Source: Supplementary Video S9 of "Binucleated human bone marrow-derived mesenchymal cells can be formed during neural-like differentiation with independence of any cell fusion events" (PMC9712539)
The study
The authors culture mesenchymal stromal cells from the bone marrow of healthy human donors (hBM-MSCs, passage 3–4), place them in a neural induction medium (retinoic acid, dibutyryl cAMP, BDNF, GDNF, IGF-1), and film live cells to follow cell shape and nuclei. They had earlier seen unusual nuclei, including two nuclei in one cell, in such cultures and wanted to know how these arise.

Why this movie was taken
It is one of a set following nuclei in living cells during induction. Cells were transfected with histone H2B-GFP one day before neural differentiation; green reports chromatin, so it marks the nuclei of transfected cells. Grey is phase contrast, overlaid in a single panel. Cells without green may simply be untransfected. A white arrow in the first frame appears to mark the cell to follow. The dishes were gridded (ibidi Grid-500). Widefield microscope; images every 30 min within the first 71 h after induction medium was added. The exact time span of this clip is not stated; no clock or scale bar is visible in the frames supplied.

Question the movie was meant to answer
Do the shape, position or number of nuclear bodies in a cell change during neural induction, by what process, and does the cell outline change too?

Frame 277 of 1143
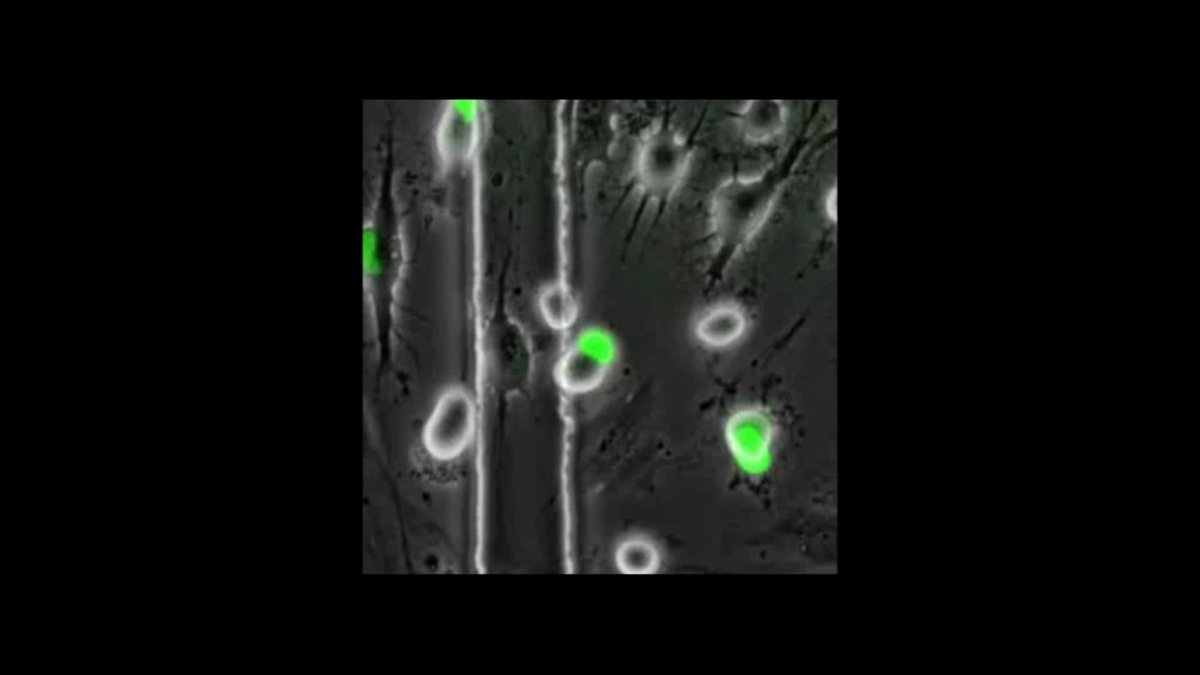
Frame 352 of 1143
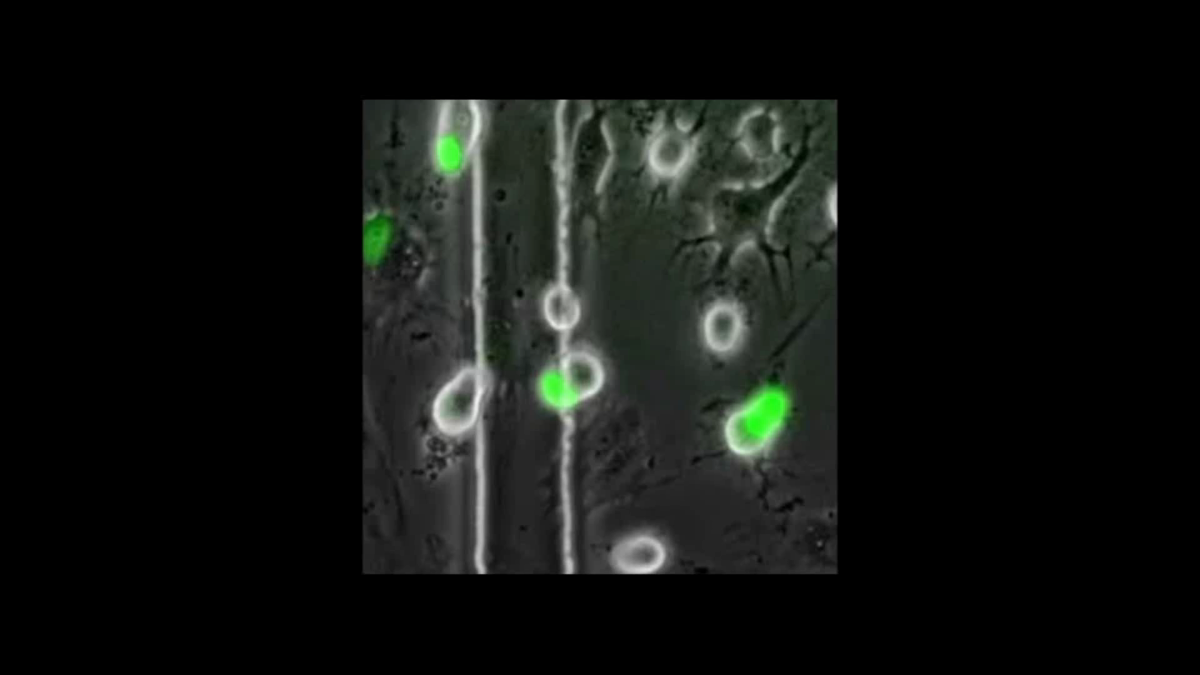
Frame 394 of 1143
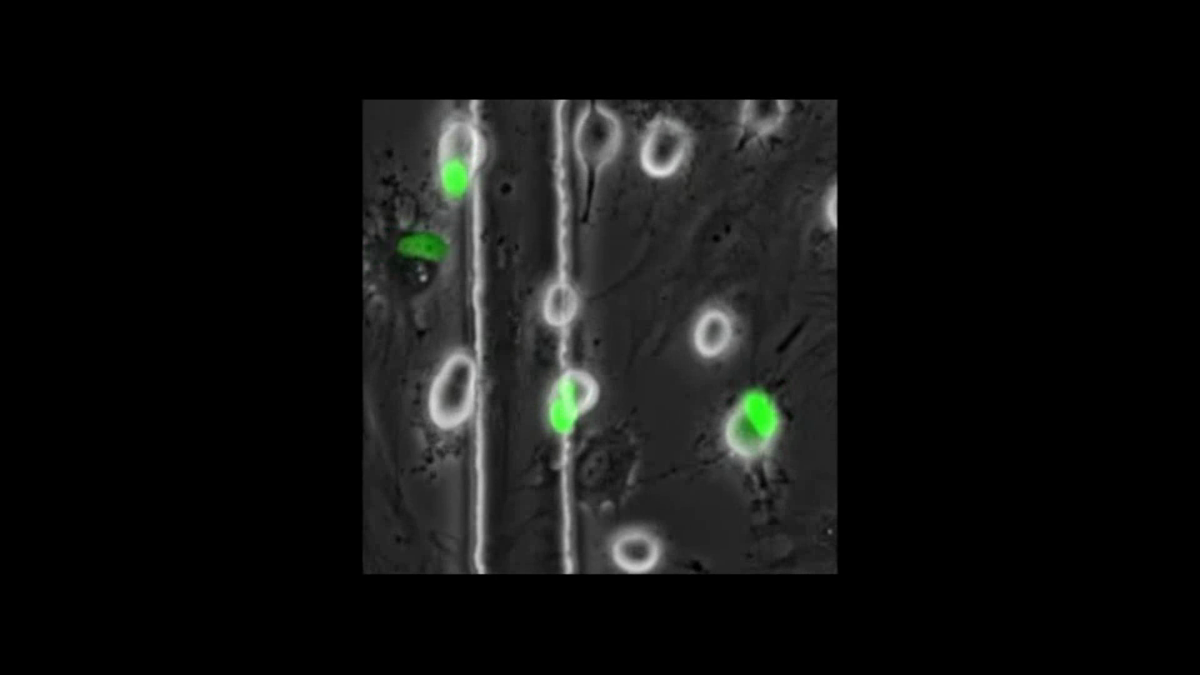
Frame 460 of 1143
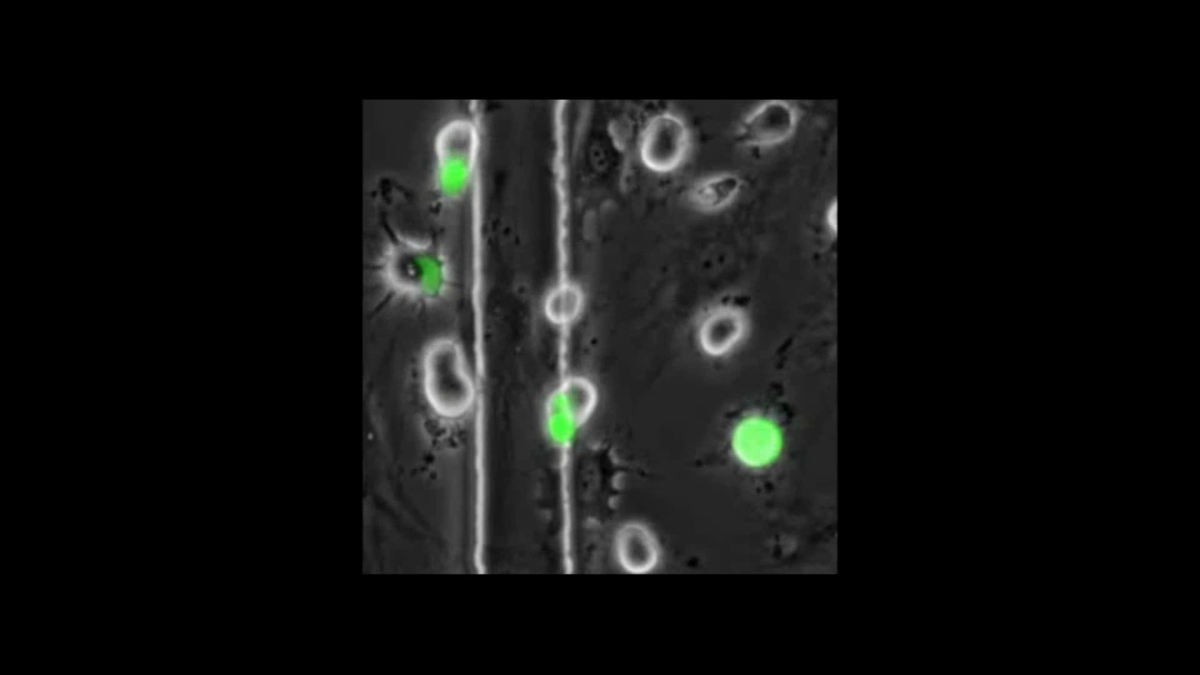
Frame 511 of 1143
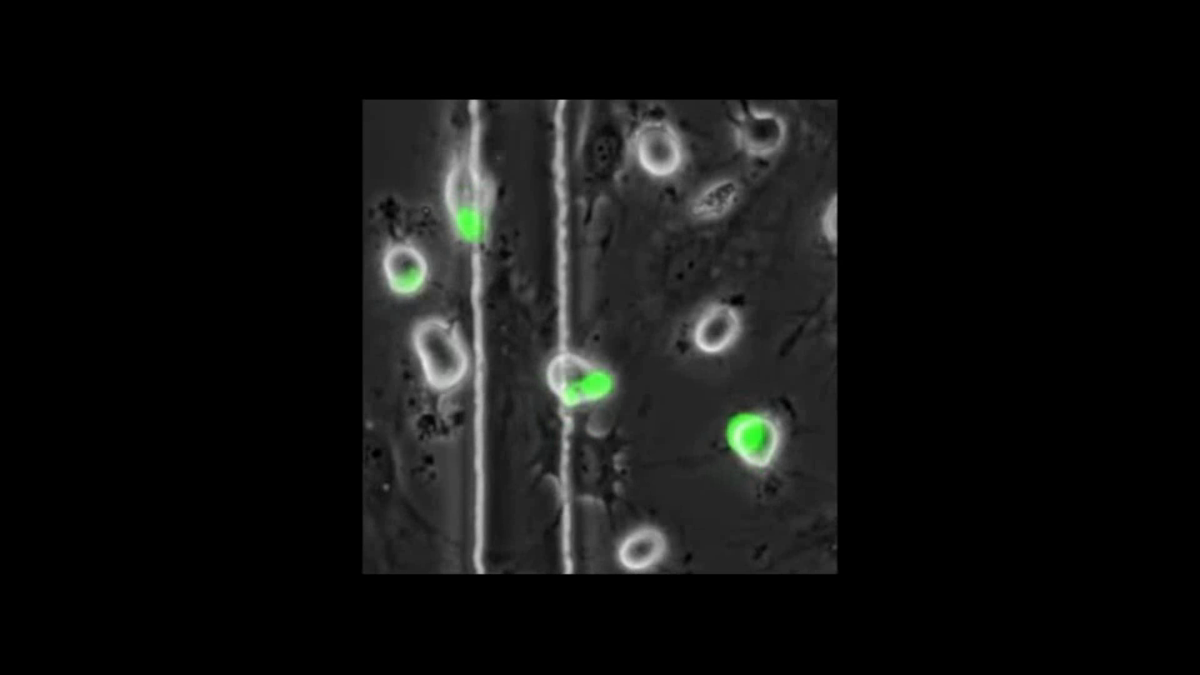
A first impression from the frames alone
A nucleus arcs most of the way around the cell centre, starting while the cell is still spread and continuing as it rounds up. The frames show the nucleus left of the granular centre at 325, above it at 389-394, to its right at 422-460, below it at 487-511 and toward the left at 519. This is one consistent sense over about 11-12 h. The cell is flat at the start and only becomes a sphere near the end. Rolling of the whole cell cannot easily explain the spread part, so this is the strongest evidence in this movie for movement of the nucleus inside the cell. Inference: orbiting may not need rounding, and rounding may only release and speed it up, since later turns take about 3 h.

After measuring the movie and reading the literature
One nucleus arcs inside a still-attached stem cell
In one of seven bone-marrow stem cells tracked while flat, the nucleus swung about half a turn past two nearby granules as the cell went from flat to starting to pull in, then swung partly back and went on circling after the cell rounded up.

The result rests on one cell: of seven labelled cells tracked while flat (nine episodes, four other movies plus this one), one showed the arc. There was no second cell with internal landmarks, no centrosome marker and no inhibitor, so cause is untested.

In that cell, at the left margin of Video S9, every distinct image was inspected rather than sampled stills. The nucleus slides from the left of a granular region, over its top, to its right. In six hours (f323-423) it goes 186 deg around two bright granules and its long axis turns about 157 deg, while the granule pair turns about 23 deg and shifts about a quarter as far. Counted only once the nucleus is clear of the frame edge (from f373), the arc is 163 deg. The stage is steady. So here the nucleus moved through the cell; it was neither resting nor carried round by a rolling cell.

The first reading needs correction. Only 61-84 deg of the arc lies in the flat cell; the quick part coincides with the first retraction fibres. The sense is not constant: the nucleus swings back about 60 deg at f423-447. The later three-hour turns run the opposite way: after rounding there are 258 deg more clockwise, then nearly four counterclockwise turns, then a stop before re-spreading. And the cell was not naive: it had partly contracted, with a bent nucleus, and re-spread just before. A nucleus following a re-polarising cell could draw a similar arc.

Other cells mostly speak against an orbit that needs no rounding. In S8 the nucleus turns about 310 deg, clockwise, but only once contraction starts; while flat it holds its axis. S6, S7, the re-spread cell of S15, and this movie's other flat episodes, two of them of this same cell, show drift and limited axis change. Even the rounded S6 cell gave no sustained axis turning. Rolling was not tested in S8 or in the round phase here.

The source paper reports nuclei moving around rounded cells, and Fig. 6 follows another cell. Supplementary figure images were not available. The nearest paper, the group's 2024 study, already argues from fixed projections against cell-body rotation and places movement after rounding. Nuclear rotation in spread epithelial cells and nuclear oscillation in attached glioma cells are known. What remains new is one tracked case in which the excursion starts before rounding and later reverses. It is a modest addition. Faster imaging of whole cells with centrosome and membrane markers would decide whether it is more.

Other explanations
(a) Repositioning as the cell shifts and re-polarises. The cell had partly contracted at about f115-300 with a bent nucleus, re-spread rightward at about f305-340, then contracted again; the granules also move 19 px. It fits a half-turn and a swing back and cannot be separated from an orbit in one cropped cell. 0.5 for the flat part.
(b) Whole-cell rolling. Against for f323-423: granule axis and fixed fibres. Not excluded for the spherical phase here, nor for S8, where no internal landmark was measured. 0.05 for the flat part.
(c) Stationary nucleus, moving cell. Refuted: 69 px in the laboratory frame with drift at most 2.5 px.
(d) Random back-and-forth. 11 of 12 clockwise-or-zero steps speak against it; the 60 deg swing back and the later reversal speak for it. 0.15.
(e) Sampling alias. Negligible while flat (at most 44 deg per image); possible when round (up to 95 deg).
(f) Chiral actomyosin circulation, as in Caco-2. Against: the granules do not circulate with the nucleus, and the direction reverses. 0.1.

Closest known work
Nearest opened: PMC10848534 (2024, same group; passages). Nuclear position changes are not cell-body rotation, because projections stay fixed; the nucleus becomes peripheral as the cell goes from flat to spherical (about 12-30 h) and 'subsequently' begins to move. Same: movement inside a fixed cell, and repositioning during rounding. Left as new: one cell in which an arc past landmarks starts before rounding, swings back, and later changes direction.
PMC12387757 (passages): nuclei of flat isolated Caco-2 cells rotate clockwise at about 50 deg/h for over 8 h with the cytoplasm; cites counterclockwise nuclear rotation in human fibroblasts. Same: rotation in spread cells. Differs: spin with the cytoplasm.
PMC3972233 (passages): back-and-forth nuclear movement in attached patterned glioma cells, dynein-dependent in C6. Its reference list names Levy and Holzbaur 2008, dynein-driven nuclear rotation in motile fibroblasts (PMC2819424, tried, not available).
PMC8187441 (2021; passages): proposes nuclear movement, without labelled live nuclei.
PMC6888846 (2019; abstract only): micronuclei movement and transient lobulation.

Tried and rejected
Stationary nucleus with drift: rejected. Rigid turning with cytoplasm in the flat phase: rejected on two granules.
Flat episodes that went against the reading, 8 of 9: this cell when first flat, 1 deg over 10 intervals; this cell re-spread later, -28 deg net; top-left cell re-spread, -34 deg net (path 242 px, net 31 px); S8 cell while flat (images 3-7), axis within 85-100 deg; S6 left, 47 deg over 13 intervals including contraction; S6 right, 37 deg over 8; S7, 81 deg net, nearly all in images 26-29, mixed stage; S15 re-spread, 6 deg net (path 310 px). These used the nuclear axis and position, not landmarks, so they would miss an arc without axis turning.
Also against: S6 left after rounding gave only -48 deg net axis turn over images 18-39, so round cells do not all show sustained circling by this measure.
For: S8, about -310 deg over images 8-18 during contraction, then a pause (images 18-21); axis unwrapping is ambiguous when the nucleus is compact.
Outline centres before image 55 and after image 101 were not used.

